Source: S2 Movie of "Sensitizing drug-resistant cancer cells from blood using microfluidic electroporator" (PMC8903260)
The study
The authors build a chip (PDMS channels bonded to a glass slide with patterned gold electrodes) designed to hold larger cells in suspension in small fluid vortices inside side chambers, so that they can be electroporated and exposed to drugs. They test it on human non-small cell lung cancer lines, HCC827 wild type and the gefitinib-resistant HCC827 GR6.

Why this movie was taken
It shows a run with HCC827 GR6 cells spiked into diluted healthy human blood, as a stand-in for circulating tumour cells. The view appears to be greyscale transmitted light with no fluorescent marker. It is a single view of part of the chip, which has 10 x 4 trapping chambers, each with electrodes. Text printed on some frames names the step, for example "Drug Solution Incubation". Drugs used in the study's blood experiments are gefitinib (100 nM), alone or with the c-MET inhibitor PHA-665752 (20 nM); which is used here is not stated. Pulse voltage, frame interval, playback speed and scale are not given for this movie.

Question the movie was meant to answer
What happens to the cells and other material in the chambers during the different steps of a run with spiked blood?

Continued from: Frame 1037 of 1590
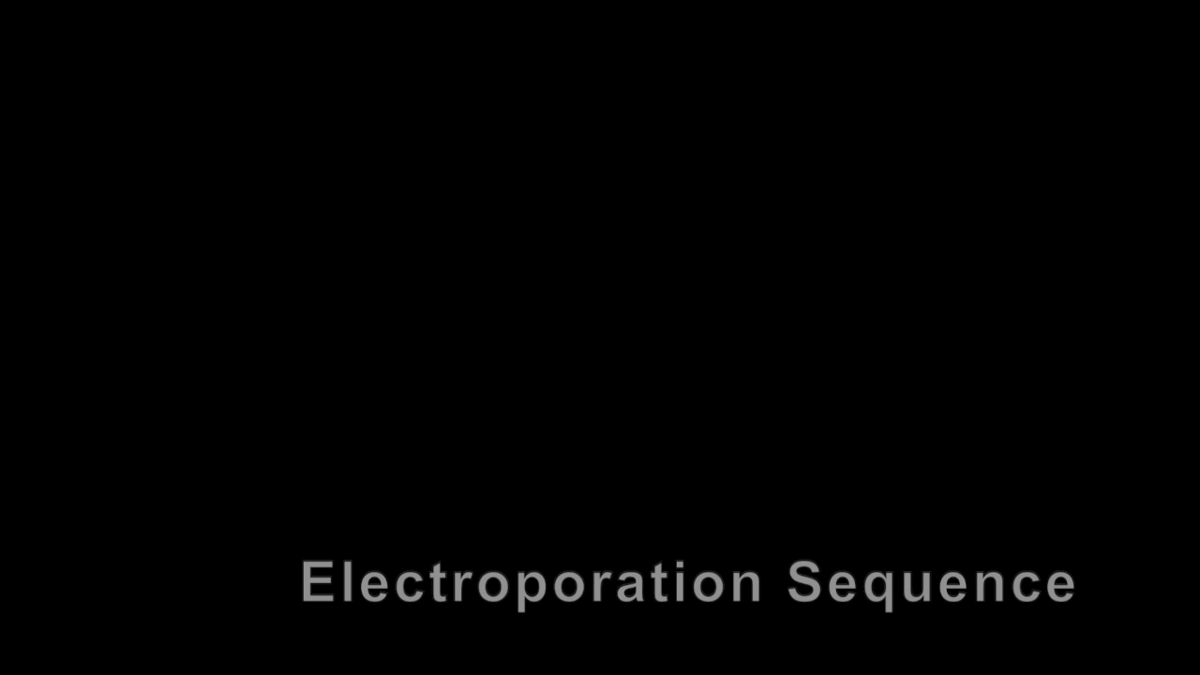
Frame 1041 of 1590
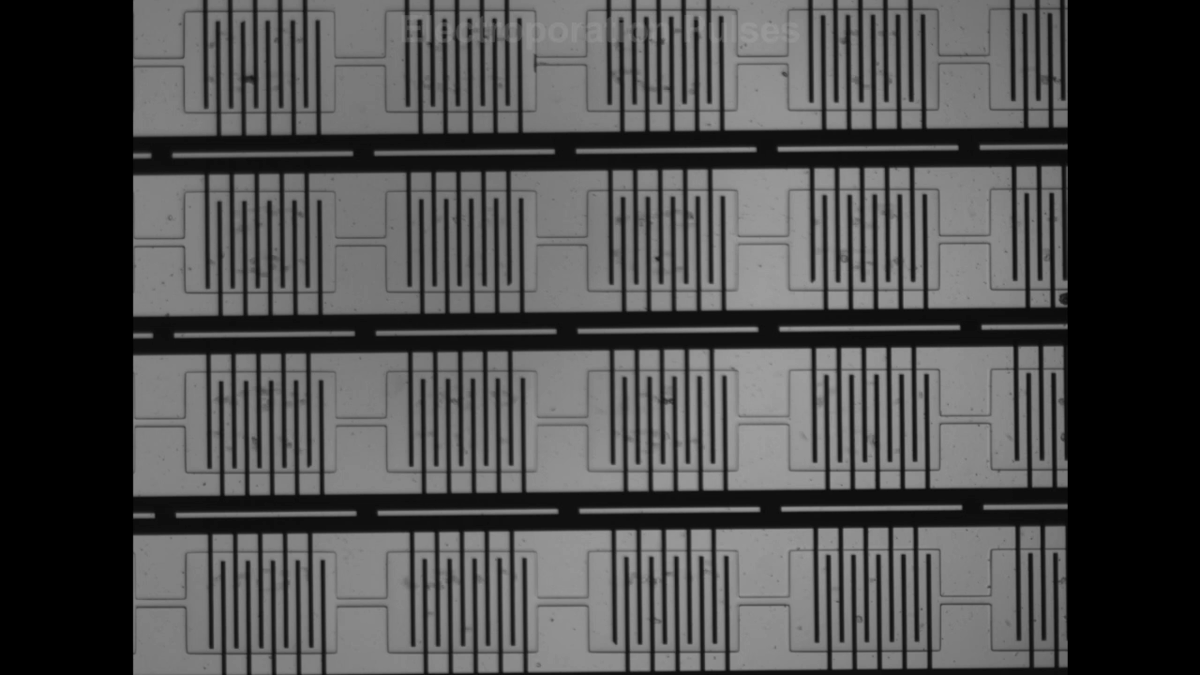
The trapped cells have come through to the start of the pulsing step in much the same arrangement, so the flow that holds them was probably maintained. Soft, often curved smudges again lie on both sides of the through-stream. The third row's first chamber is well populated and the second row's second is nearly empty, as before the cut. Had the flow stopped for long, the cells would probably have drifted or settled out of this two-sided pattern, although a single frame can't show them orbiting.

The caption announcing pulses is only beginning to appear, so this is best taken as a pre-pulse baseline, though it can't exclude pulses already delivered. No gas bubbles are visible at the electrodes, and there is no obvious wholesale loss or new clumping of cells. The overall dimness comes from the video fade and says nothing about lysis. Whether the retained bodies are GR6 cells or large leukocytes is still unresolved.

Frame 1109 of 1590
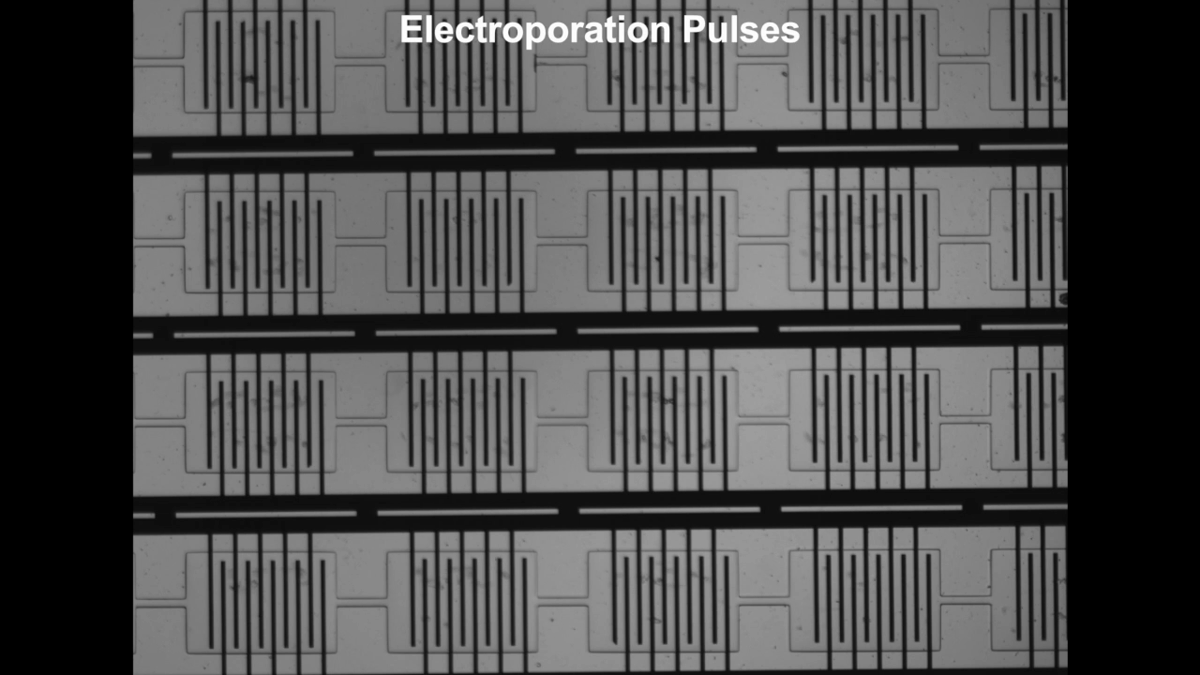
The retained cells stay in orbit under the pulsing caption, with no visible loss, lysis or clumping. The soft bodies keep changing position on both sides of the through-stream, while each chamber roughly keeps its load: the third row's first and third chambers stay populated, and the second row's second nearly empty. Flow is therefore still running, and any pulses delivered have not visibly disrupted trapping or destroyed many cells.

That fits reversible poration, since nanometre-scale pores would be invisible here, but it equally fits pulses not yet applied or too weak to porate. Showing permeabilisation would need a dye-uptake readout.

A few sharper, ring-like bodies appear in the second row's fourth chamber and shift between views. They could be slower-moving cells or small clusters that blur less; small bubbles are less likely but not excluded, as one was already there when the caption appeared. No expanding gas is seen at the electrodes, so gross electrolysis is not evident.

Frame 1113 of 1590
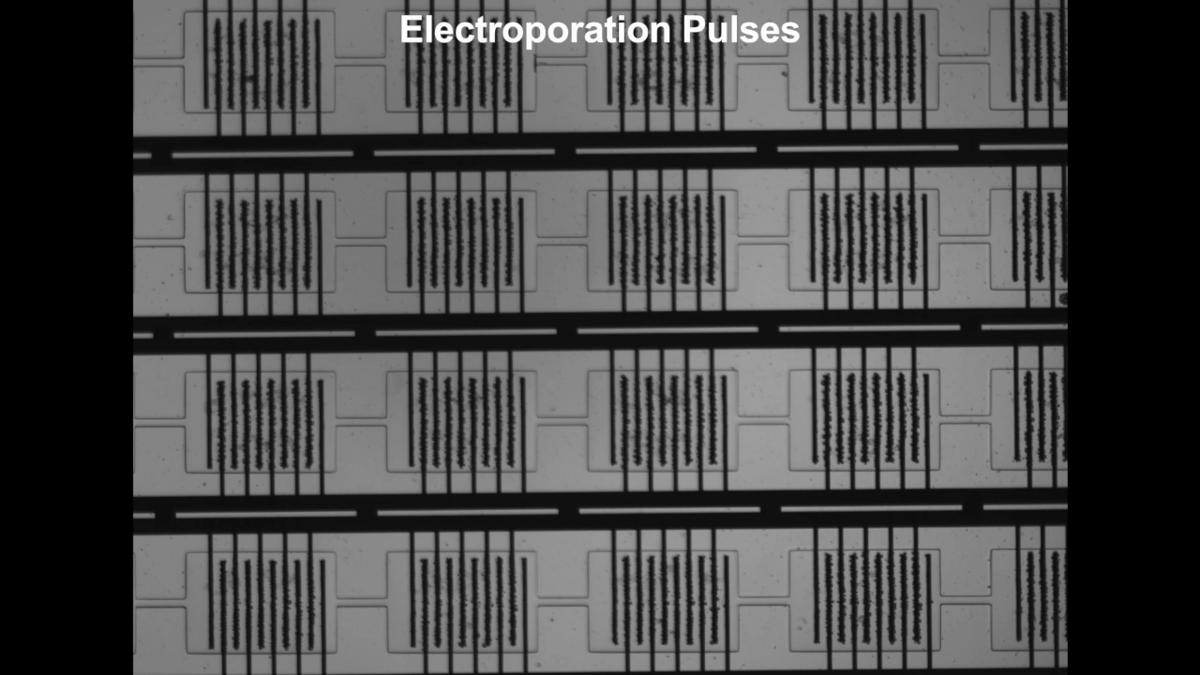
The electrodes are now delivering current to the chambers, and water is probably being electrolysed at the metal. Dark, beaded fringes appear on the inner fingers of every chamber within a few frames, the pattern expected of hydrogen and oxygen bubbles. Cells drawn to the electrodes are an unlikely explanation, because the nearly empty second chamber of the second row is fringed too. The outermost fingers stay mostly smooth, probably because each faces only one opposing neighbour and carries less current. Fringing is heavier in the fourth column than in the bottom row's first chamber, so the electrical dose may be uneven.

The earlier apparent tolerance of pulsing was therefore probably a pre-pulse state. Faint smudges remain between some fingers, so some cells may persist, but the gas hides too much to judge loss or lysis. Bubbles could disturb the vortices, and local pH shifts could injure cells. Gassing shows that current flowed, not that membranes were porated.

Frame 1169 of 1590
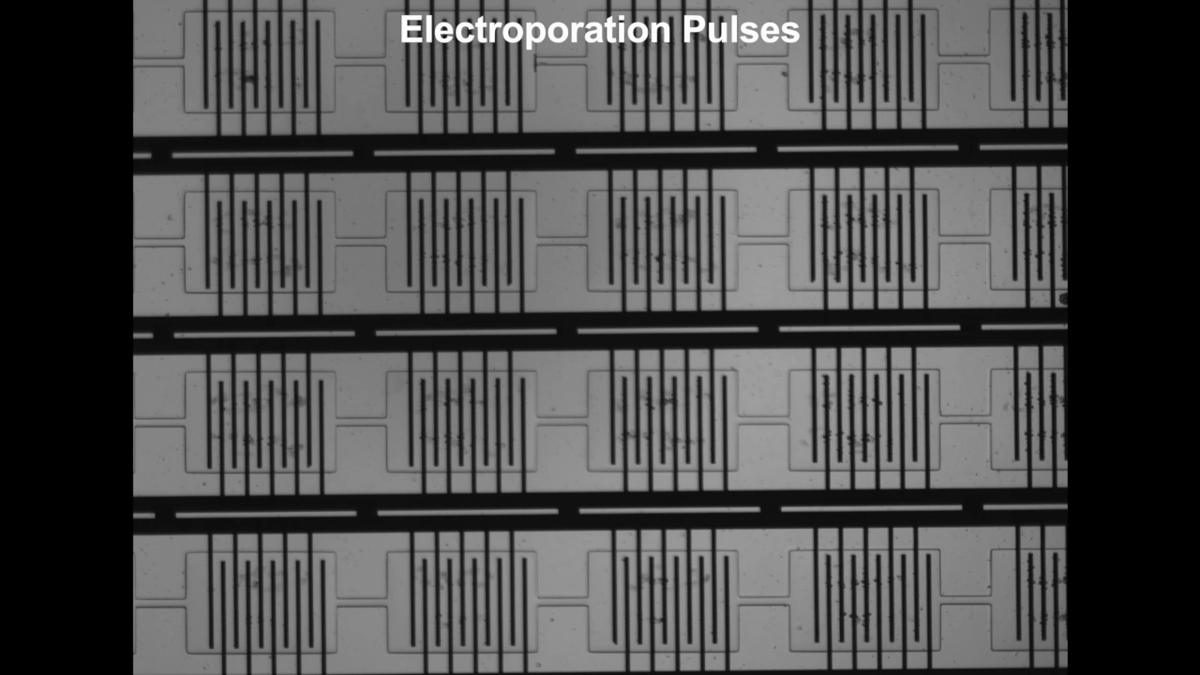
The retained cells stay in their chambers, as a population, through two bursts of current, and the vortices keep holding them; whether they are still viable can't be seen. The electrode fringes fade almost completely, return abruptly on the same inner fingers in every chamber about 30 frames after the first burst, then fade again. This repeated, chip-wide rhythm fits bubbles made by separate pulses, then dissolving or being swept off by flow.

As the gas clears, soft bodies reappear on both sides of the through-stream and shift position, notably in the third row's first and third chambers. This weakens the concern that bubbles would wreck trapping, though a few cells could have lysed unseen.

The last bubbles linger in two bands flanking the midline, probably because the slower flow near the vortex centres removes gas less effectively. They persist longest in the fourth column, where fringing was heaviest, supporting an uneven electrical dose. Specks in the second row's formerly near-empty second chamber may therefore be gas rather than newly captured cells. Poration itself remains unshown.

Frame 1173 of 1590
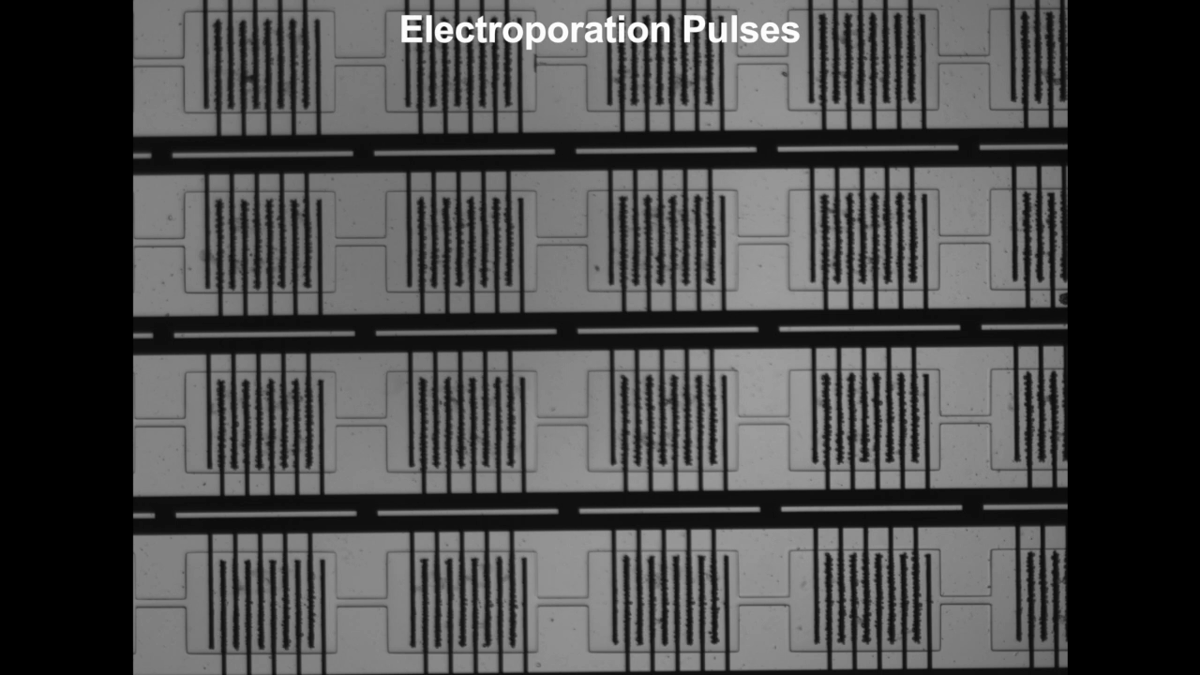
The trapped cells are now hit by a third burst of current, as long after the second as the second was after the first. Just beforehand the remaining gas was still shrinking and soft bodies lay on both sides of the through-stream. Within about three frames, dark beaded fringes coat the inner fingers of every chamber again.

The new gas lines nearly the full length of each finger, whereas the leftovers sat in two side bands. Gas is therefore made all along the metal, and the bands probably reflect uneven clearance by flow. Outer fingers stay mostly smooth, and the bottom row's first chamber is again more lightly fringed than the fourth column. This repeated pattern points to the circuit's current distribution rather than to where cells happen to be.

Faint bodies remain between some fingers, but gas hides too much to count losses from this burst, and the cells' viability and membrane state are unknown.

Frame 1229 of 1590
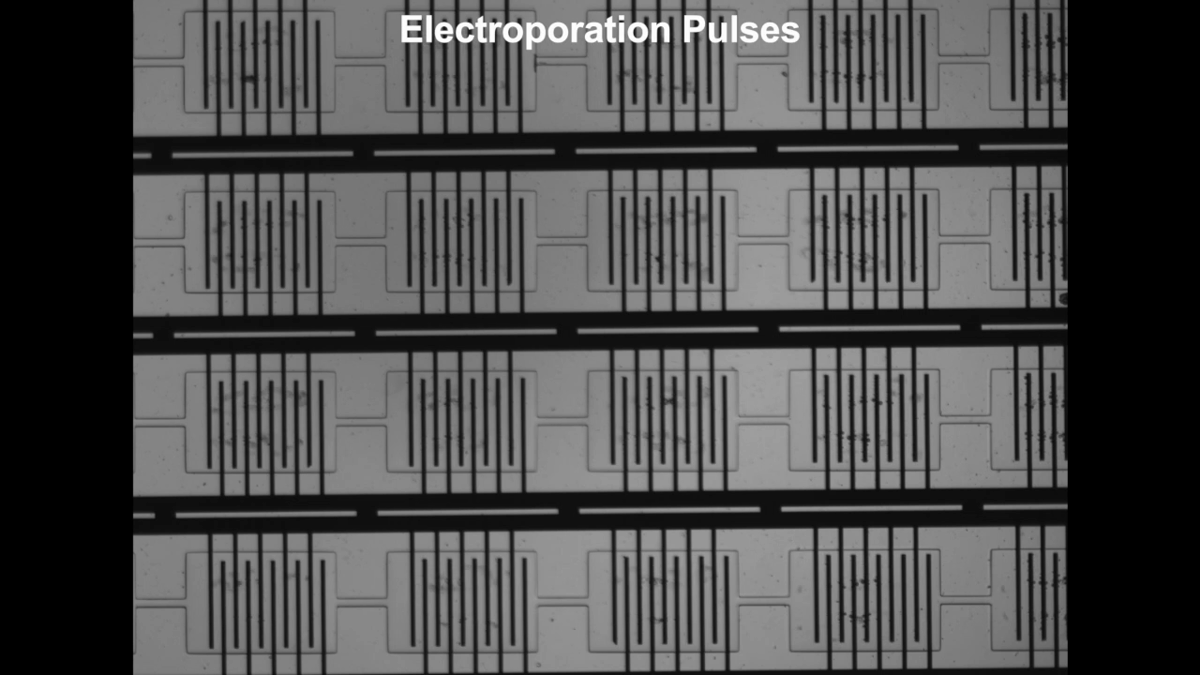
The trapped cells take at least one more burst of current, the fourth seen, and stay in their vortices. Gas from the third burst clears nearly completely, the inner fingers of every chamber fringe again, and that gas is mostly gone by the end. The cycle is so regular that flow and dissolution evidently remove the gas between bursts before it can build up and block the vortices.

Soft bodies reappear on both sides of the through-stream after each clearing, notably in the third row's first and third chambers. In the second row's fourth, some lie beside the outermost finger, away from the gassing metal, so they are probably cells rather than bubbles. The dark beads on that column's inner fingers are more likely leftover gas.

Orbiting between bursts probably helps poration: cells move through an uneven field and may rotate, so different membrane patches face the electrodes each time. No mass loss or lysis is visible, but small losses, poration and viability can't be judged.

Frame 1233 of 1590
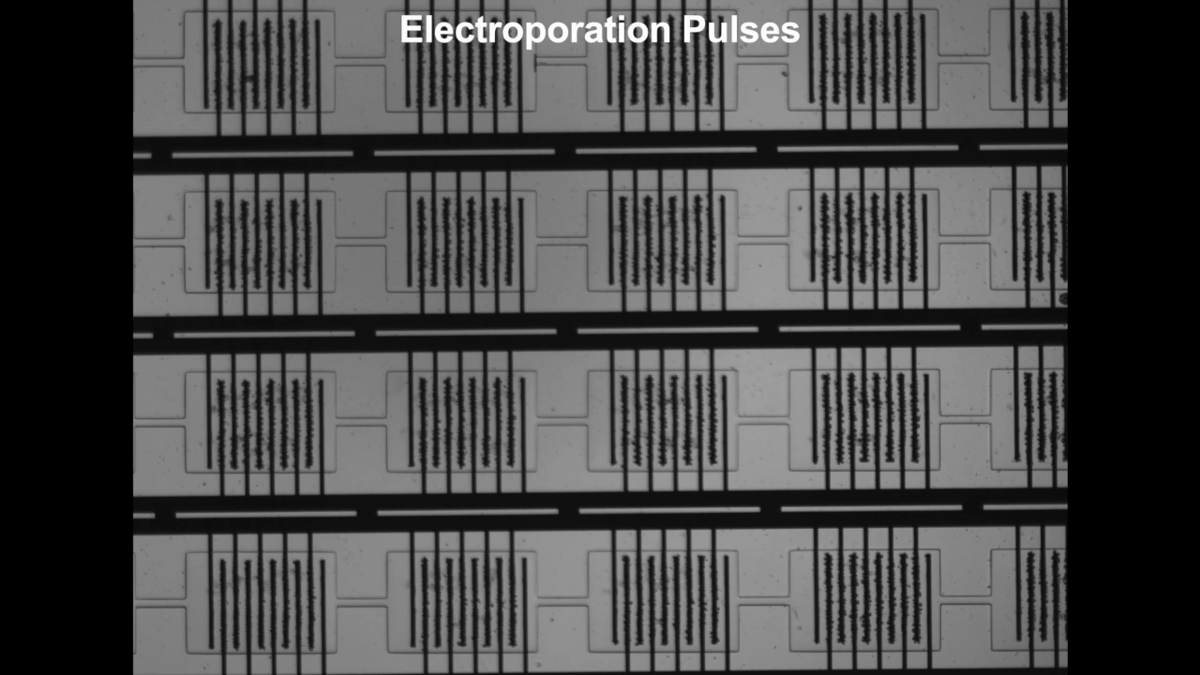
The trapped cells are hit by a fifth burst of current, and at least some stay in place while it gasses. Until just before the burst, only leftover bubbles and soft bodies lay in the two side bands. Within about three frames the inner fingers of every chamber are beaded along most of their length. In the second row's fourth chamber, faint bodies still lie beside the smooth outermost finger, where gas is unlikely to mimic them, so the vortices are not emptied at onset.

Alternate fingers look slightly more heavily beaded, but the heavier set is now the opposite one from that in the first two bursts, in the middle rows together. Fixed cathodes, which would make twice as much hydrogen as the anodes make oxygen, should always favour the same fingers. A pulse whose polarity alternates is more likely, and related vortex chips use 1 ms bursts of alternating square wave partly to limit bubbles and pH change (PMC5357946). The waveform here is not given, so how far local pH shifts reach the orbiting cells is unknown. Losses, viability and poration remain hidden.

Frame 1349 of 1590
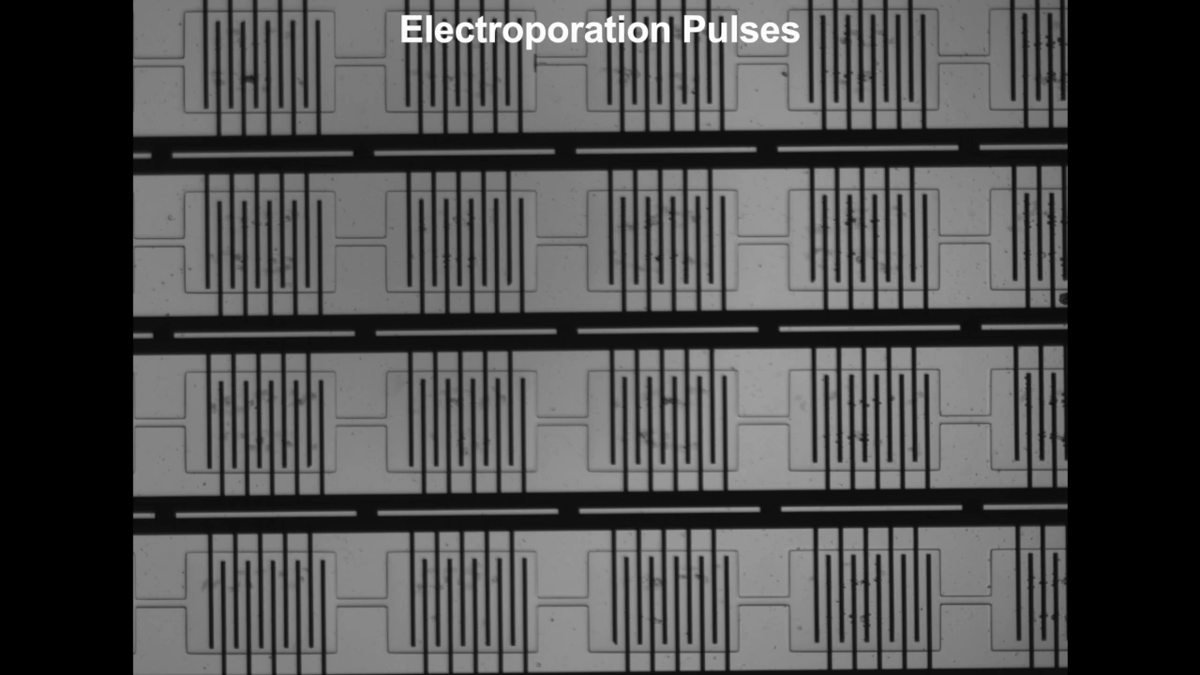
The trapped cells go through three more rounds of current, making eight in all, and a sparse population still orbits at the end. Beads line the inner fingers three times, about 30 frames apart, and each time largely clear, so bubbles keep being removed rather than blocking the vortices. The interval ends soon after a clearing, with soft bodies on both sides of the through-stream in the third row's first and third chambers. In that row's fourth chamber, bodies shift position beyond the smooth outermost finger, where gas is unlikely to mimic them.

A few dark beads in the fourth column stay at nearly the same spots on the fingers through each clearing. They are not orbiting. They are probably slowly dissolving bubbles in weak flow, but cells or lysis debris stuck to the metal would look similar, so some damage can't be excluded.

No wholesale release or lysis is visible. Repeated pulses could have porated the cells cumulatively, but nothing here reports permeability or viability.

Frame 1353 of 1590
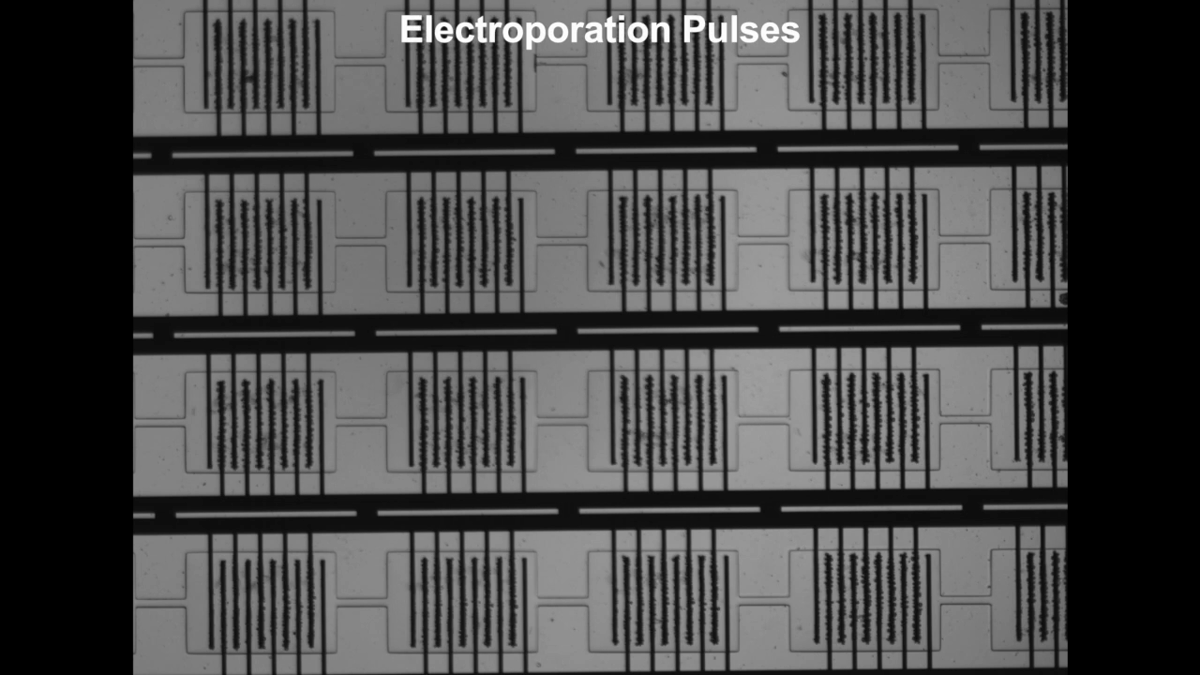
The trapped cells take another burst of current, the ninth, and at least some are still in their chambers as gas forms. Just beforehand, soft bodies lay on both sides of the through-stream. Within about three frames, bubbles line the inner fingers of every chamber. Faint bodies remain beside the smooth outermost finger in the second row's third and fourth chambers, beyond the outermost finger of the third row's fourth, and between fingers in the third row's third, so this burst hasn't emptied the vortices at onset.

The fringe is again lightest in the top row's and bottom row's first columns and heavy in the fourth column. After so many bursts, the electrodes still gas along most of their length, and as heavily as at the start, so leftover bubbles haven't visibly cut off the current. The cells in weakly gassing chambers may be receiving a smaller cumulative dose, but their permeability and viability remain unmeasured.

